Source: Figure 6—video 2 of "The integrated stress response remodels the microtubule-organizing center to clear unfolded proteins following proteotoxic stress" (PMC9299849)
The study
The authors work with cultured mouse skin squamous cell carcinoma cells whose own eIF2α was replaced by a tagged wild-type version (S51, able to mount the integrated stress response) or a version that cannot be phosphorylated (S51A). They ask what this response does in cells exposed to proteotoxic stress, caused by the proteasome inhibitor bortezomib.

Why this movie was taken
It is part of a scratch-wound test of cell movement. Only S51 cells are shown. All cells express GFP (green). A confluent layer was given vehicle or 100 nM bortezomib for 6 h, washed into drug-free medium and scraped at the time of the wash; the dark area is the cell-free scratch. There is one panel, labelled with the condition: the file opens on Vehicle and ends on Bortezomib, apparently one after the other, so the printed clock probably restarts. Methods state time-lapse confocal imaging every 2 min for 8 h; the clock reads 0:00 in the first frame and about 7 h 50 min in the last. Scale bar 70 µm.

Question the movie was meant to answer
How do S51 cells at the scratch edge behave over about 8 h, with and without prior bortezomib treatment?

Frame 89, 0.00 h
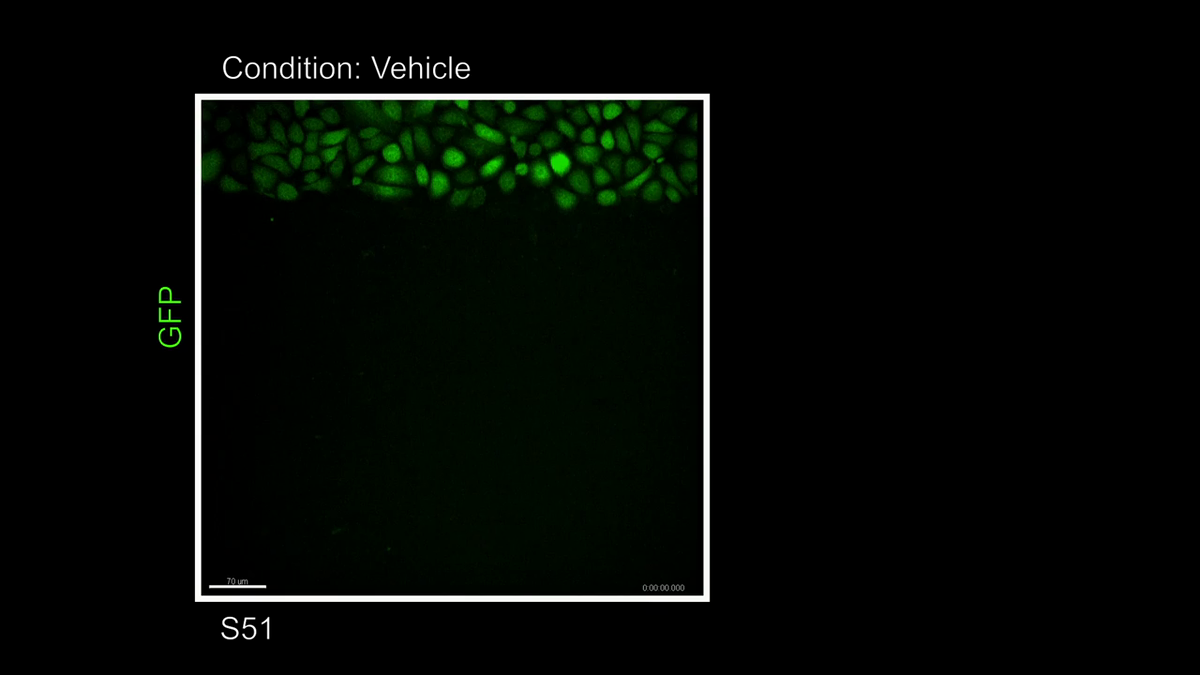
These squamous carcinoma cells form an epithelial sheet, held together by cadherin junctions and anchored to the dish by integrin adhesions. In other keratinocyte and carcinoma sheets, scraping removes the neighbours on one side; the bordering cells then polarise through Rac and actin, extend lamellipodia into the space, build new adhesions and pull followers along. That work depends on microtubules, adhesion turnover and continued protein synthesis. Bortezomib blocks the proteasome, so misfolded proteins accumulate, and stress kinases phosphorylate eIF2α at serine 51, lowering general translation while favouring selected mRNAs such as ATF4. S51 cells keep that switch, so the experiment asks whether they can still move after the stress.

Here the vehicle-treated cells, which set the baseline, have just lost their neighbours and have not visibly responded. GFP fills the cell bodies, which lie close together as rounded, polygonal or spindle forms with no shared orientation toward the gap. The margin is fairly even, and the border cells show compact outlines without broad protrusions, although very thin lamellae could hold too little GFP to register. The uneven GFP probably reflects differences in expression and cell thickness; it does not report eIF2α phosphorylation. The scratch contains no intact cells, so any cell appearing there later must have moved in.

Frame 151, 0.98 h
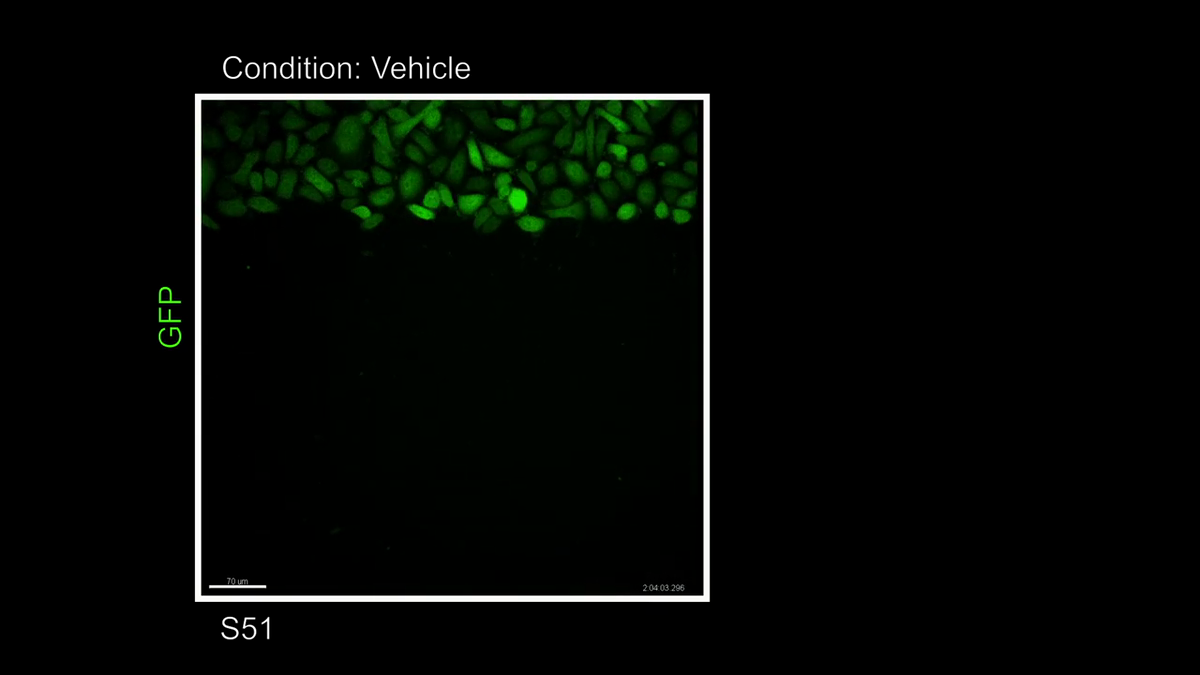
The vehicle-treated sheet has begun to advance as a group. On the printed clock its margin gains only about 2 µm in the first half hour, then moves at some 15-20 µm per hour, roughly 25 µm in all by 2 h. The border cells probably use the short lag to polarise and build new adhesions. Division alone is unlikely to explain the advance, because individual cells travel. One very bright cell moves about 45 µm forward and 60 µm sideways, and a cell just behind the margin covers over 60 µm to reach the front row. The cells are therefore exchanging neighbours while the sheet stays together, which suggests junctions that can be remodelled rather than cells scattering.

More cells behind the edge are now elongated, several toward the gap, while some border cells lie along it. Followers are thus moving or being stretched too, probably by traction through cadherin contacts combined with their own crawling. Broad lamellipodia are still not evident; Rac-driven lamellae too thin to show in cytoplasmic GFP probably supply the forward pull.

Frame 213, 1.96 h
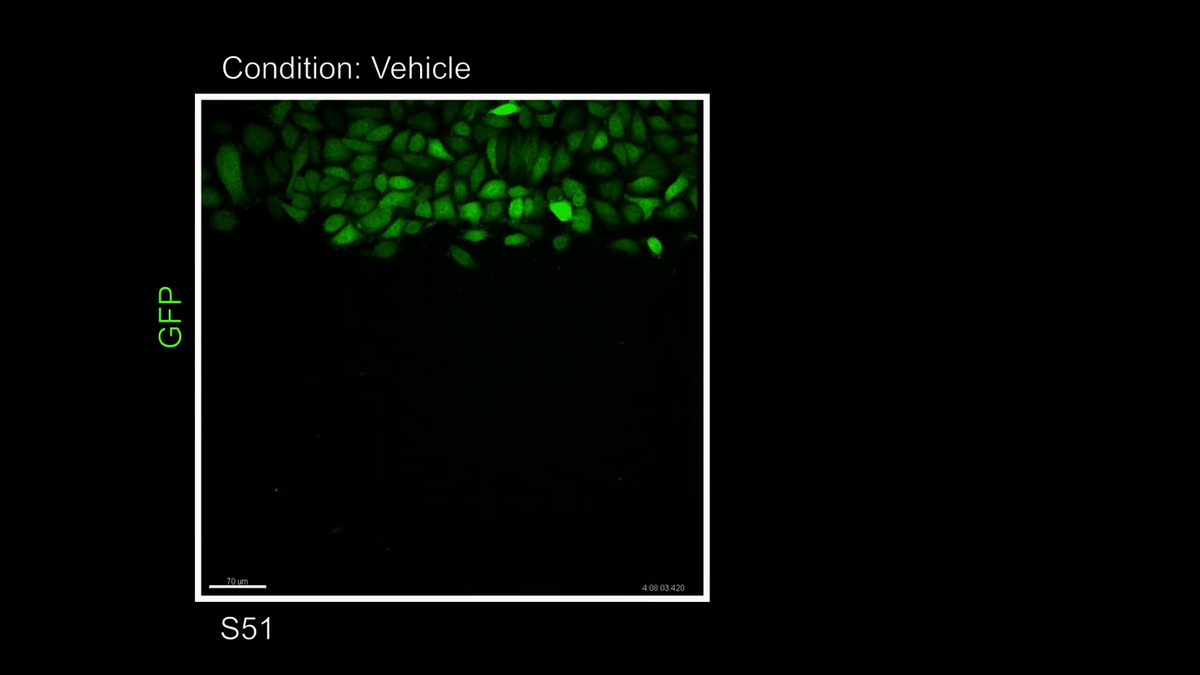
The vehicle-treated sheet keeps moving into the scratch, but its advance is now uneven: much of the margin gains roughly 20-40 µm over about 2 h on the printed clock, while one flank barely moves. Late in the interval, several border cells sit ahead of the next row with dark spaces behind them. Their contacts may be loosening, or they may remain joined through processes too thin to show in cytoplasmic GFP, so this is not clear detachment.

Front position is not a fixed role. The very bright cell travels about 50 µm, mostly along the margin; it sits in the front row, then slips back by some 15-20 µm as other cells take the lead. Followers keep the region behind the edge filled, consistent with active crawling throughout the sheet. Cells probably take turns leading as their Rac-driven protrusions, adhesions and neighbours' pull shift, with local differences in traction or crowding making one flank lag.

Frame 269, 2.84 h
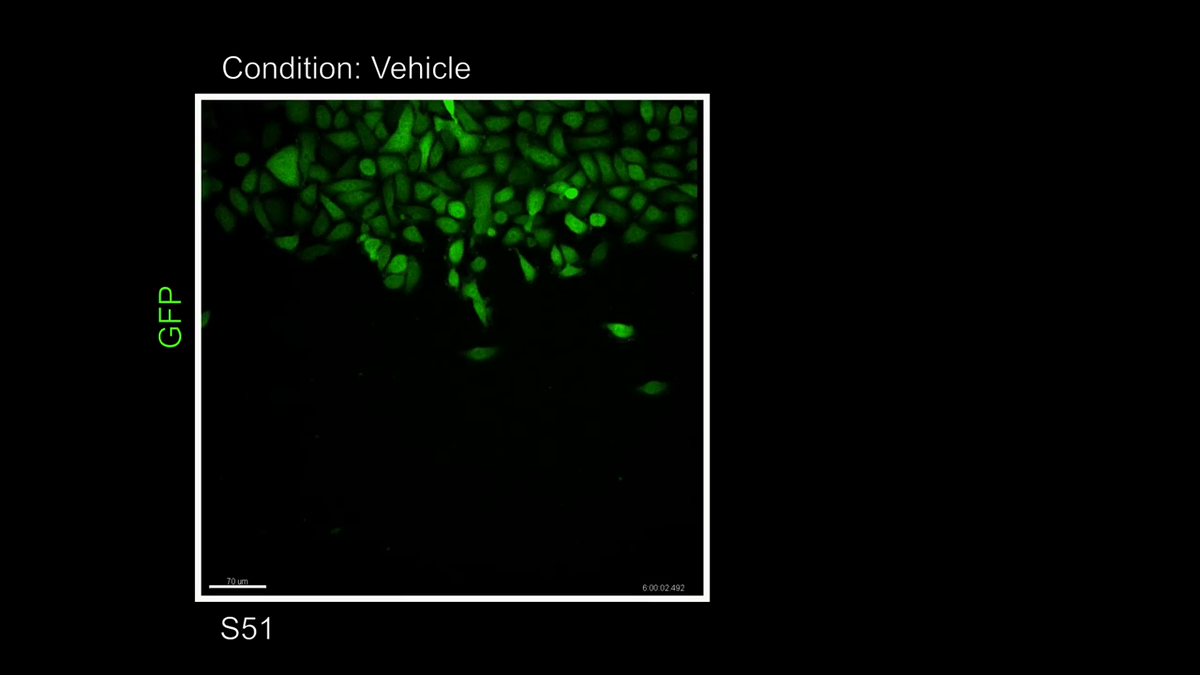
The vehicle-treated border has begun shedding individual cells, so movement is now partly collective and partly solitary. Over nearly 2 h on the printed clock, three leading cells travel roughly 110-180 µm, while most of the sheet gains a few tens of micrometres or less. They go ahead of the cells behind them, so they are crawling, not being pushed, and their bodies are now clearly detached, although fine tethers could escape detection.

The fastest cells often lie with their long axis across their path. Fish keratocytes look like this when a crescent lamellipodium pulls a crosswise cell body (PMC12582641), which supports thin lamellae ahead of these GFP-filled bodies. Two cells travel side by side, then part; one leads on while the other ends up in a short file extending from the sheet, so contacts can be remade.

The edge is also dividing while it migrates. One border cell draws into a sphere by about 5:00, splits into two touching bodies at 5:30 and the pair respreads within about 15 min; another pair forms nearby at about 5:20. The very bright cell becomes a sphere too, and its section then shrinks without fragmenting. That is probably mitosis with the cell lifting out of the focal plane, as crowded epithelial cells can (PMC4696517), though its daughters are not yet visible.

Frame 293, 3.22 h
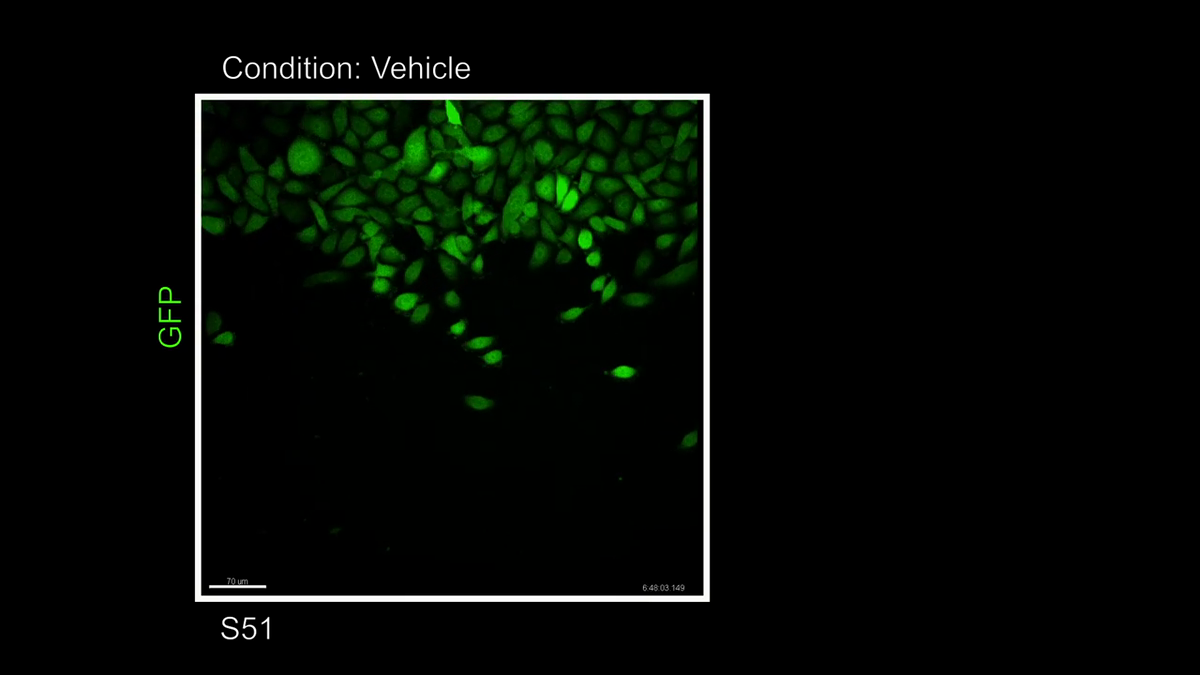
Vehicle-treated cells now leave the sheet in streams. In 48 min on the printed clock, three bodies break away from the border, each travelling roughly 60-65 µm: two come from the short file, and the third is the leading daughter of the edge cell that divided at 5:30. Mitosis thus interrupts migration only briefly. The file's tip cell first tapers into the gap, then shortens into a compact form turned across its path. This fits release of tension as rear contacts let go, followed by lamellipodial crawling, though the lamella itself is not visible.

Nearby, a second loose chain extends from the border, and the sheet between the two advances little. Followers probably keep transient contacts with leaders, or migrate over matrix the leaders have modified. The three earliest solitary cells cover about 50-80 µm without pausing, so they sustain their speed and direction without visible neighbours.

Just behind the margin, the very bright sphere respreads and by about 6:30 resolves into two equally bright, equally sized cells pressed together, which then elongate side by side. No other cell nearby is as bright, so these are almost certainly its daughters and the earlier rounding was mitosis, not death.

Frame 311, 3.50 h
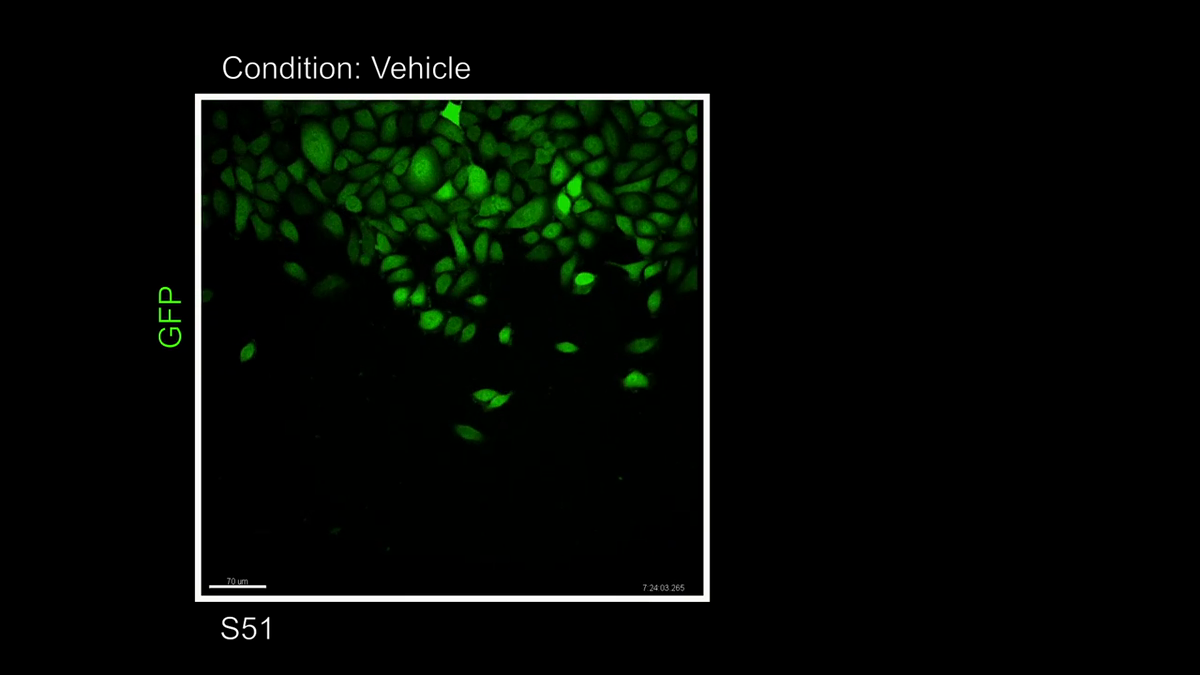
Vehicle-treated cells keep invading the scratch, but escaped cells now differ in speed and heading. In 36 min on the printed clock, two former file-mates travel roughly 50-65 µm while touching or nearly touching, so solitary-looking cells can still move as partners. Their companion, the daughter cell that left with them, covers a similar distance mostly sideways, as if no longer steered by neighbours. One early escapee slows to about 20 µm and broadens, so its persistence has limits; its dominant lamellipodium may be giving way to competing protrusions as it turns.

Behind them, three cells form a row abreast that advances about 20-40 µm with others close behind, so collective invasion continues. The second chain instead comes apart: its brightest cell peels away while others shift along the margin, consistent with weak, reversible junctions.

The two very bright sister cells behind the edge swivel from side by side to end to end, staying in contact, so a junction formed at division can outlast this shuffling.

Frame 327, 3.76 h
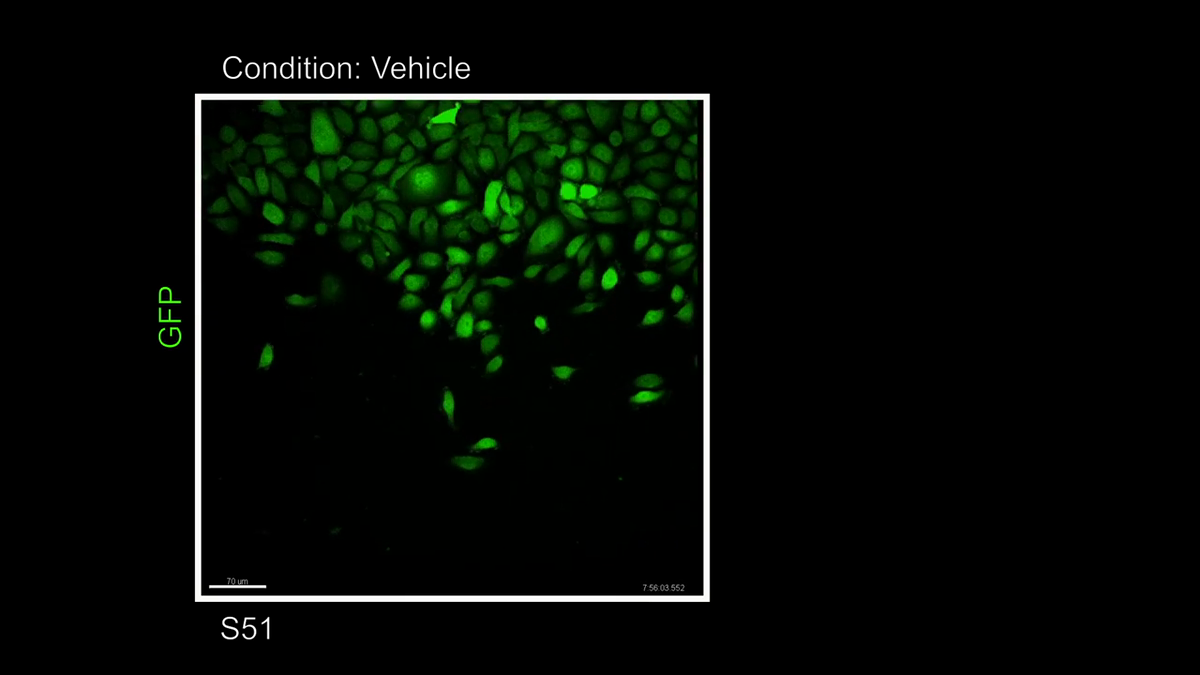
Near 8 h on the printed clock, vehicle-treated cells are still migrating, and their partnerships form and dissolve within tens of minutes. Over this 32 min the touching pair parts midway: one cell turns sideways and travels about 50 µm, elongating with its tail or front toward the gap, while the other advances about 55 µm and nearly catches the farthest cell. Elsewhere, a follower gains about 45 µm against its leader's 25 µm and draws alongside. Their cadherin contacts are probably weak and quickly remade, and a follower may be drawn along ground its leader has already modified.

The three cells abreast swing into a file as the front cell moves about 50 µm forward and sideways, so streams can form by rearrangement as well as by pulling followers out. The two very bright cells swivel back to lie side by side without separating, so some contacts last. The vehicle baseline is thus sustained motility with loose cohesion and no general stall.

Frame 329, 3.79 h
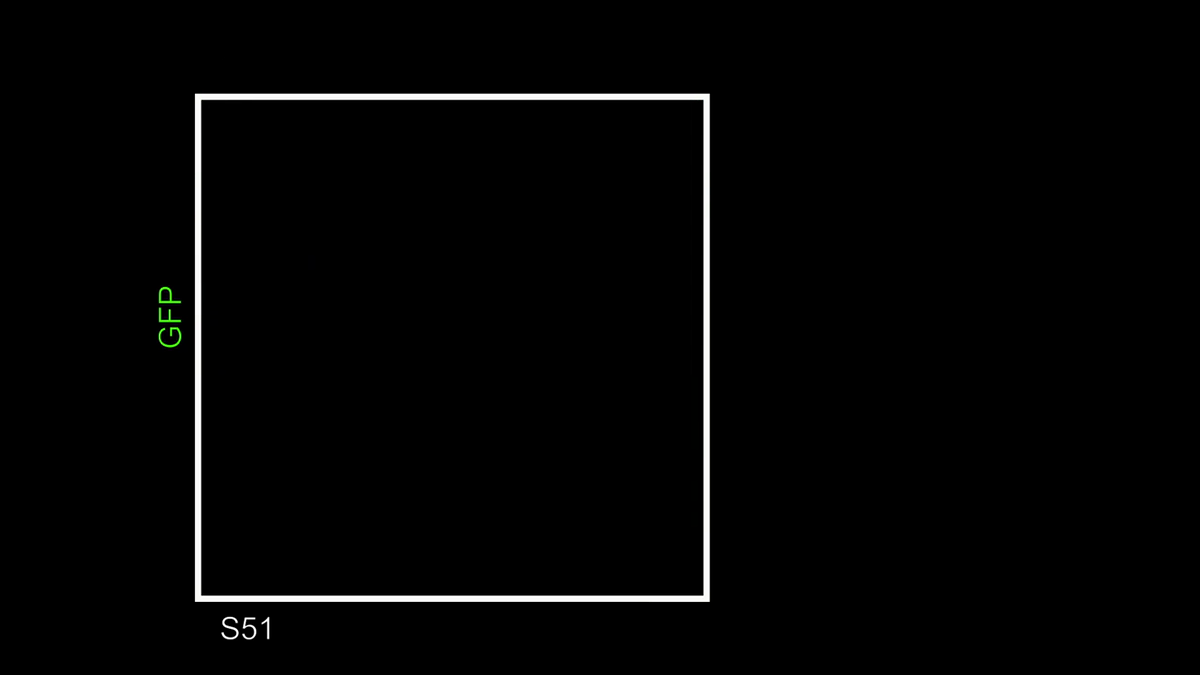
The vehicle-treated cells are still crawling when their recording ends at 7 h 58 min on the printed clock. In the final 2 min, several escaped cells shift by roughly 2-4 µm, mostly deeper into the scratch, while one moves sideways. The sheet barely changes. A step this small is only a rough measure, but it fits the speeds seen earlier and gives no sign of a late stall. The GFP then disappears everywhere at once because the movie is changing condition, not because cells died or lost the protein.

The vehicle baseline is therefore slow, uneven sheet advance plus fast, loosely attached escapees. The bortezomib-treated S51 cells, not yet shown, can be judged against it. Slower crawling could reflect lingering proteotoxic damage or reduced translation; preserved motility would suggest that they can protect or restore their migration machinery. Without S51A cells, neither result alone could be assigned to eIF2α phosphorylation.

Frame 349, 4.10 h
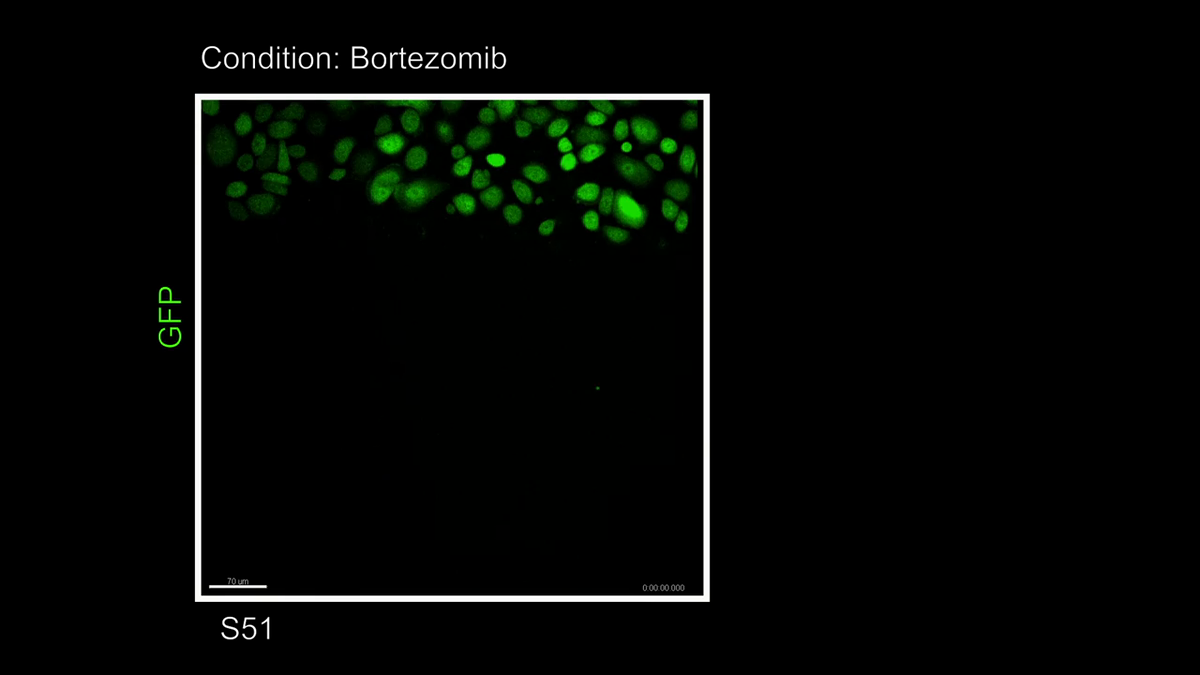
Bortezomib-treated S51 cells now replace the vehicle culture, and the clock restarts at 0:00, just after drug wash and scraping, so no movement can be judged yet. After 6 h of proteasome inhibition, most border cells are still present and hold GFP, arguing against wholesale lysis. Many are compact ovals with dark spaces between them, while a few are broad or tapered. They may have retracted or loosened their contacts, but lamellae too thin for GFP to reveal could bridge those spaces. Several small, round, bright cells and fragments could mark dying, mitotic or scrape-damaged cells.

Washing does not reset the cells at once. Bortezomib is known to leave the proteasome slowly, and accumulated misfolded proteins take time to clear. eIF2α phosphorylation is probably still limiting general translation while ATF4 supports recovery, though GFP does not report this. The empty scratch now tests whether these cells can still polarise and crawl.

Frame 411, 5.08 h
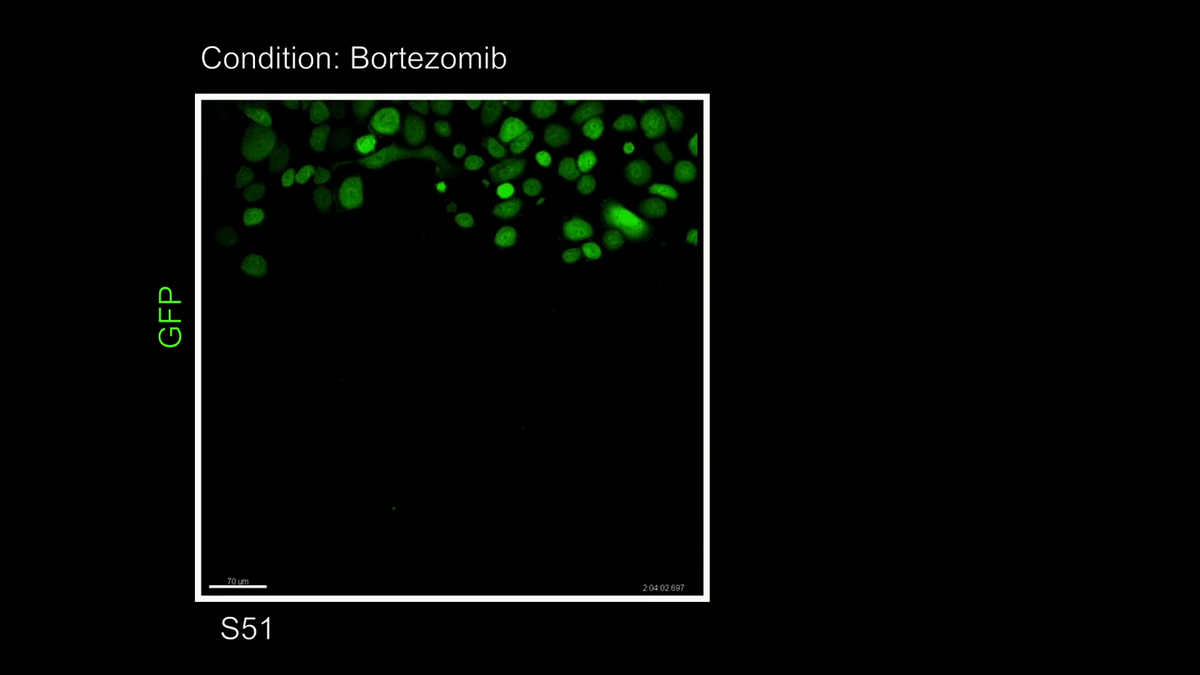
The bortezomib-treated S51 cells are already crawling, so 6 h of proteasome inhibition has not disabled their migration machinery. Over about 2 h on the printed clock, one border cell travels some 75 µm into the scratch, faster after the first 40 min; a second moves roughly 35 µm forward and as far sideways. Much of the margin gains only about 20-40 µm, similar to the vehicle sheet's start, though more ragged.

Two broad border cells part: one spreads along the margin into a spindle about 140 µm long, pulling back from the gap and leaving a bay. Its contractile cortex and adhesions at both ends probably hold this tension.

At about 1:25, a border cell collapses within some 6 min from about 410 to 160 µm² and brightens into a small, lobed body that stops moving, probably by apoptosis; a dimmer lobed fragment beside it stays put throughout. Proteotoxic damage may thus be killing some cells while others migrate, though scraping could contribute. Without S51A cells, the survivors' motility cannot be credited to eIF2α phosphorylation.

